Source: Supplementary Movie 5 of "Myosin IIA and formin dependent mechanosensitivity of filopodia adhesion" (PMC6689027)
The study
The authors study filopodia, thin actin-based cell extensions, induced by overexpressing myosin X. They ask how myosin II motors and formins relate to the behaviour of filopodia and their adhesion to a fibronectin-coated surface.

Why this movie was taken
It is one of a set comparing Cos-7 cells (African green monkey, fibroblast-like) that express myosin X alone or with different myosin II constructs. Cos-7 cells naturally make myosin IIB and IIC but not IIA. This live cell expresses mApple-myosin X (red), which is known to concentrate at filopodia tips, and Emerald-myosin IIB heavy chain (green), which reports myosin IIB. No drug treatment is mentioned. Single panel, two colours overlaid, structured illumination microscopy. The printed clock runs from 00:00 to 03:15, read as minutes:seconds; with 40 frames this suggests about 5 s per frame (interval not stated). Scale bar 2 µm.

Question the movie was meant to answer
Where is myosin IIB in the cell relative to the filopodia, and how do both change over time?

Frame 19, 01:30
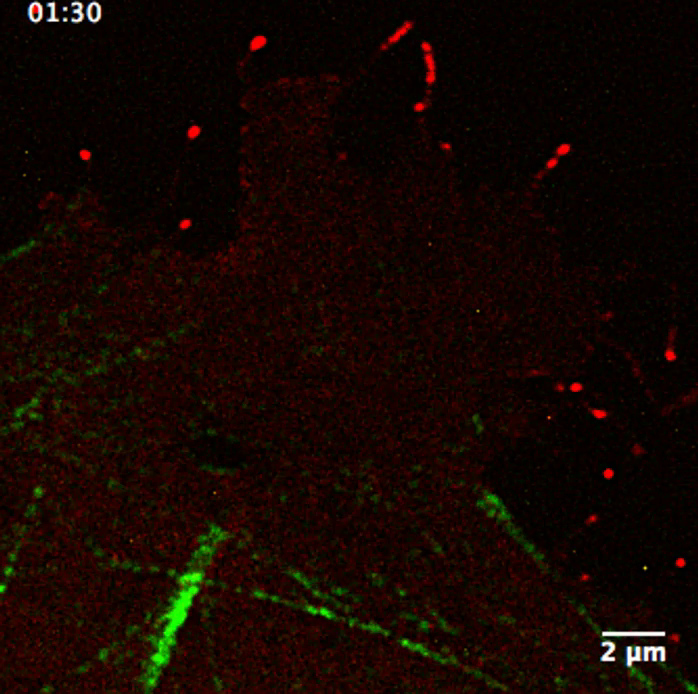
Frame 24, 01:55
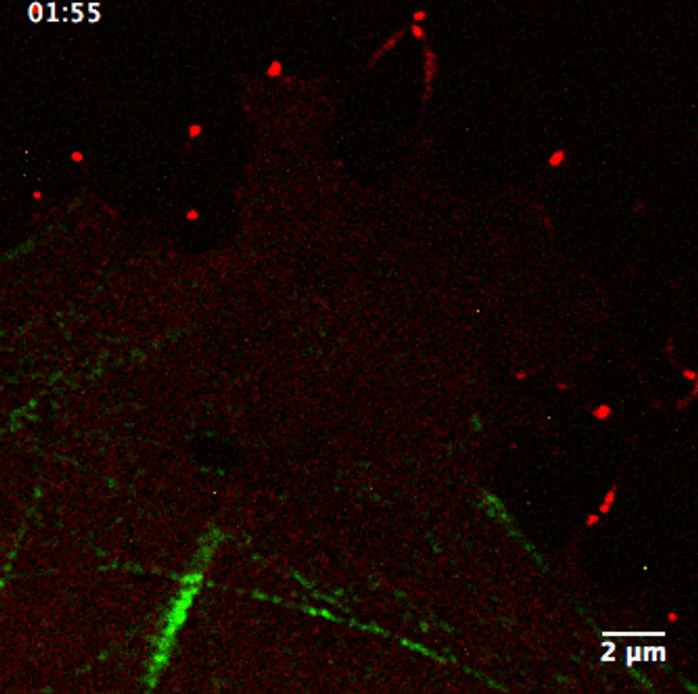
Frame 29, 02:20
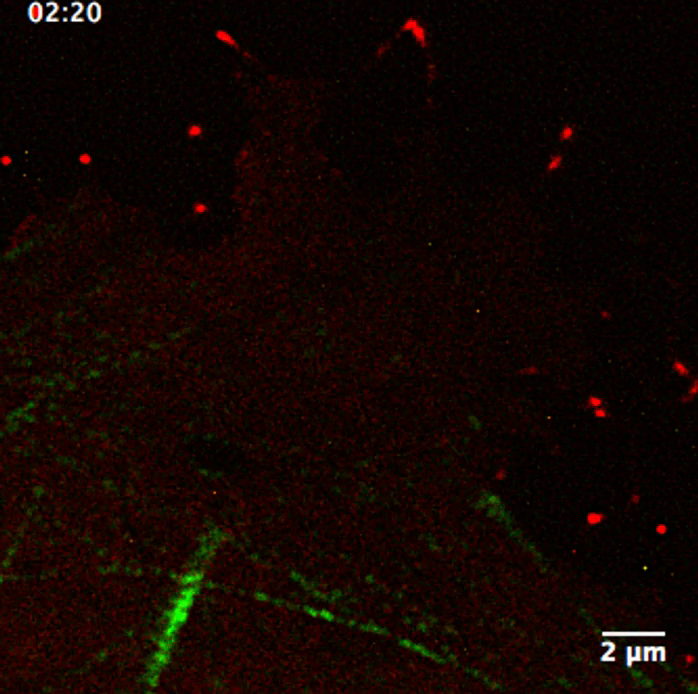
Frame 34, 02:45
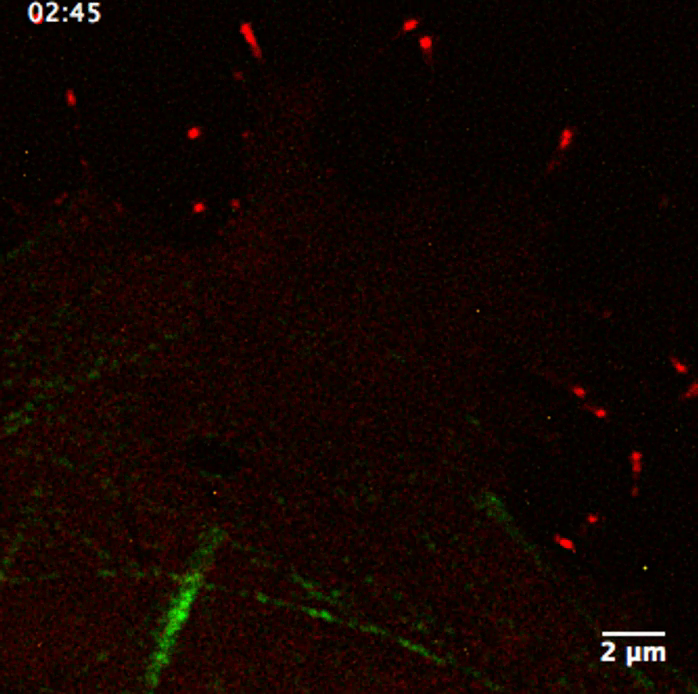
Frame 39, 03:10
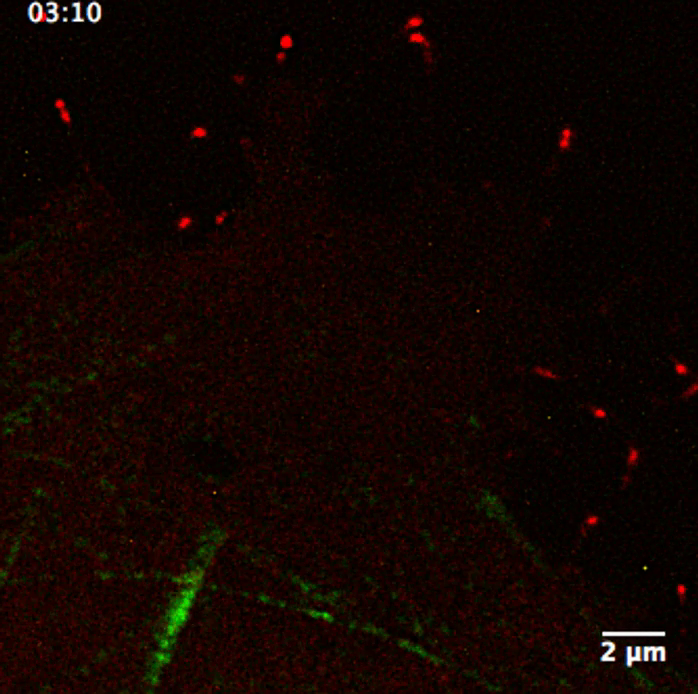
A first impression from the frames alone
One filopodium tip switches between two preferred stations and returns to the first. Seen: the inner spot settles next to the cell at about 01:25-01:50, moves about 0.6-0.7 µm to a second position, stays there about 02:00-02:45, then returns at 02:55 to within roughly 0.1 µm of the first station and stays until 03:15. The outer spot barely moves until the last frame. The notes call such movements sweeping, but free sweeping should not pick out the same points twice. Inference: the substrate or remaining adhesion components may keep a memory of the site that recaptures the tip. Two mechanical equilibria of a bent shaft could also give two stations. Positions are read by eye from contact sheets.

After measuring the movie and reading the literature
Filopodium tip lengthens, shortens, and stops again nearby
In one thin cell extension, seen once, the tip moved out by about two thirds of a micrometre, paused and came back to within 0.1 µm of its start, but it moved along its own shaft, so ordinary growth, pause and shrinkage can explain it, and whether the surface marks that spot is untested.

A filopodium is a thin actin-filled finger, and myosin X marks its tip. In one Cos-7 cell the first reader saw one tip rest near the cell, move to a second place and come back, and suggested that the surface might remember the first site. That idea cannot be tested directly: no adhesion protein, actin or membrane is labelled, and the excursion happened once.

The movement is real. Tracking gives a first pause in frames 19-23, a second in frames 26-34 and a third in frames 37-40. The stations are 0.675 µm apart, and the return lands 0.056 µm from the first, or about 0.09 µm after correcting for slow drift. It is one continuous spot, and its neighbour does not move with it.

The suggestion rested on a sideways sweep. The tip instead travels at 46-48°, with only 31 nm spread across that line. The faint shaft points to 225-230° in all five phases, the reverse direction; the signal is weak on the way back and after the return. The simplest reading is that the filopodium lengthened and shortened. Its outward speed, 56-68 nm/s, is close to the reported growth of 67 nm/s. Its return, 51-62 nm/s, is about twice the reported mean shrinkage, although the authors' HeLa-JW histogram includes such speeds.

A tip confined to a line will sometimes stop twice in the same place. Across five movies including this one, 3 of 46 backward moves did so, against 2.7 expected when step lengths are shuffled. In this movie alone it was 1 of 7, against 1.4 expected. The test is weak. The 46 moves come from 16 tracks, only 6 are consecutive pauses, the other two returns were not checked by eye, and tracks in two movies are less linear than here. It shows no need for memory and does not rule it out.

At the empty first station, red signal is slightly above its surroundings (12.3 against 7.3-10.4). The shaft lying over it could explain this; so, in principle, could something left behind. A structure in the shaft that halts shortening, or a myosin X cluster sliding inside a fixed finger, also remains possible.

The paper reports growth, pauses and shrinking, and another group reports repeated extension of myosin X filopodia in Cos-7 cells, with turns. What remains is one example on an unchanged axis. Tracking many tips with actin and talin or vinculin labelled would show whether any stopping point is special.

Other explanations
1. Substrate or adhesion memory recaptures the tip, about 7%. For: tight pauses at S1 on both visits, slight red excess at empty S1. Against: no excess of returns. Not testable here.
2. A structural stop in the shaft or near the base halts shortening at one length, about 8%. For: at S1 the tip is still about 0.8-1 µm from the bright cell edge, so it was not simply pressed against it. No marker; untested.
3. Two equilibria of a bent or swinging shaft, about 3%. Against: shaft angle stays 225-230° and the path follows it. Tilt out of focus could mimic shortening; spot signal hardly changes.
4. A myosin X cluster sliding in a static filopodium, about 6%. For: the paper describes rearward patch movement. Against: nothing left ahead at S2 (9.7, bay 6.6-9.6). Not excluded without a membrane label.
5. Artefact (drift, swapped spots, repeated frames), about 1%. Against: checks.

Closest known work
Nearest: PMC6689027 (source, opened): the same growth-pause-shrink behaviour and growth speed. PMC5651867 (opened, passages): myosin X filopodia in Cos-7 slow, retract and extend again; differs by sharp turns at the second extension, vinculin and Arp2/3 at turning points, collagen coating. What is left as new: one filopodium re-extending on the same axis and stopping again within 0.1 µm, n = 1, not above chance.
PMC8960877 (opened, passages): growth and shrinkage with twisting, sweeping tips; this tip moves along its shaft.
PMC4167701 (opened, passages): shaft integrin adhesions mature with lamellipodium cycles; about adhesions, not tip return.
PMC2910478 (opened, passages): stationary versus laterally moving filopodia.
PMC8456781, PMC6345628 (abstracts only): integrin and adhesion proteins in myosin X filopodia; possible markers for the test.

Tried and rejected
- Drift: up to about 0.08 µm over frames 18-40; the 0.67 µm switch survives, the return distance grows to about 0.09 µm.
- Swapped spots: one continuous spot.
- Lateral sweep: rejected by path and bootstrapped shaft angle.
- Remnant at the empty station: green no clear signal, red only slightly raised; undecided.
- Myosin IIB at the spot: compression texture.
- Excess of returns over chance: none pooled (3 of 46) or in any single movie (main 1 of 7; N93K 0 of 8; myosin X alone 0 of 10, from 1 track; ΔFERM 2 of 21; IIA no eligible moves). The detector did recover the target.
- Synchrony with the outer spot: none.

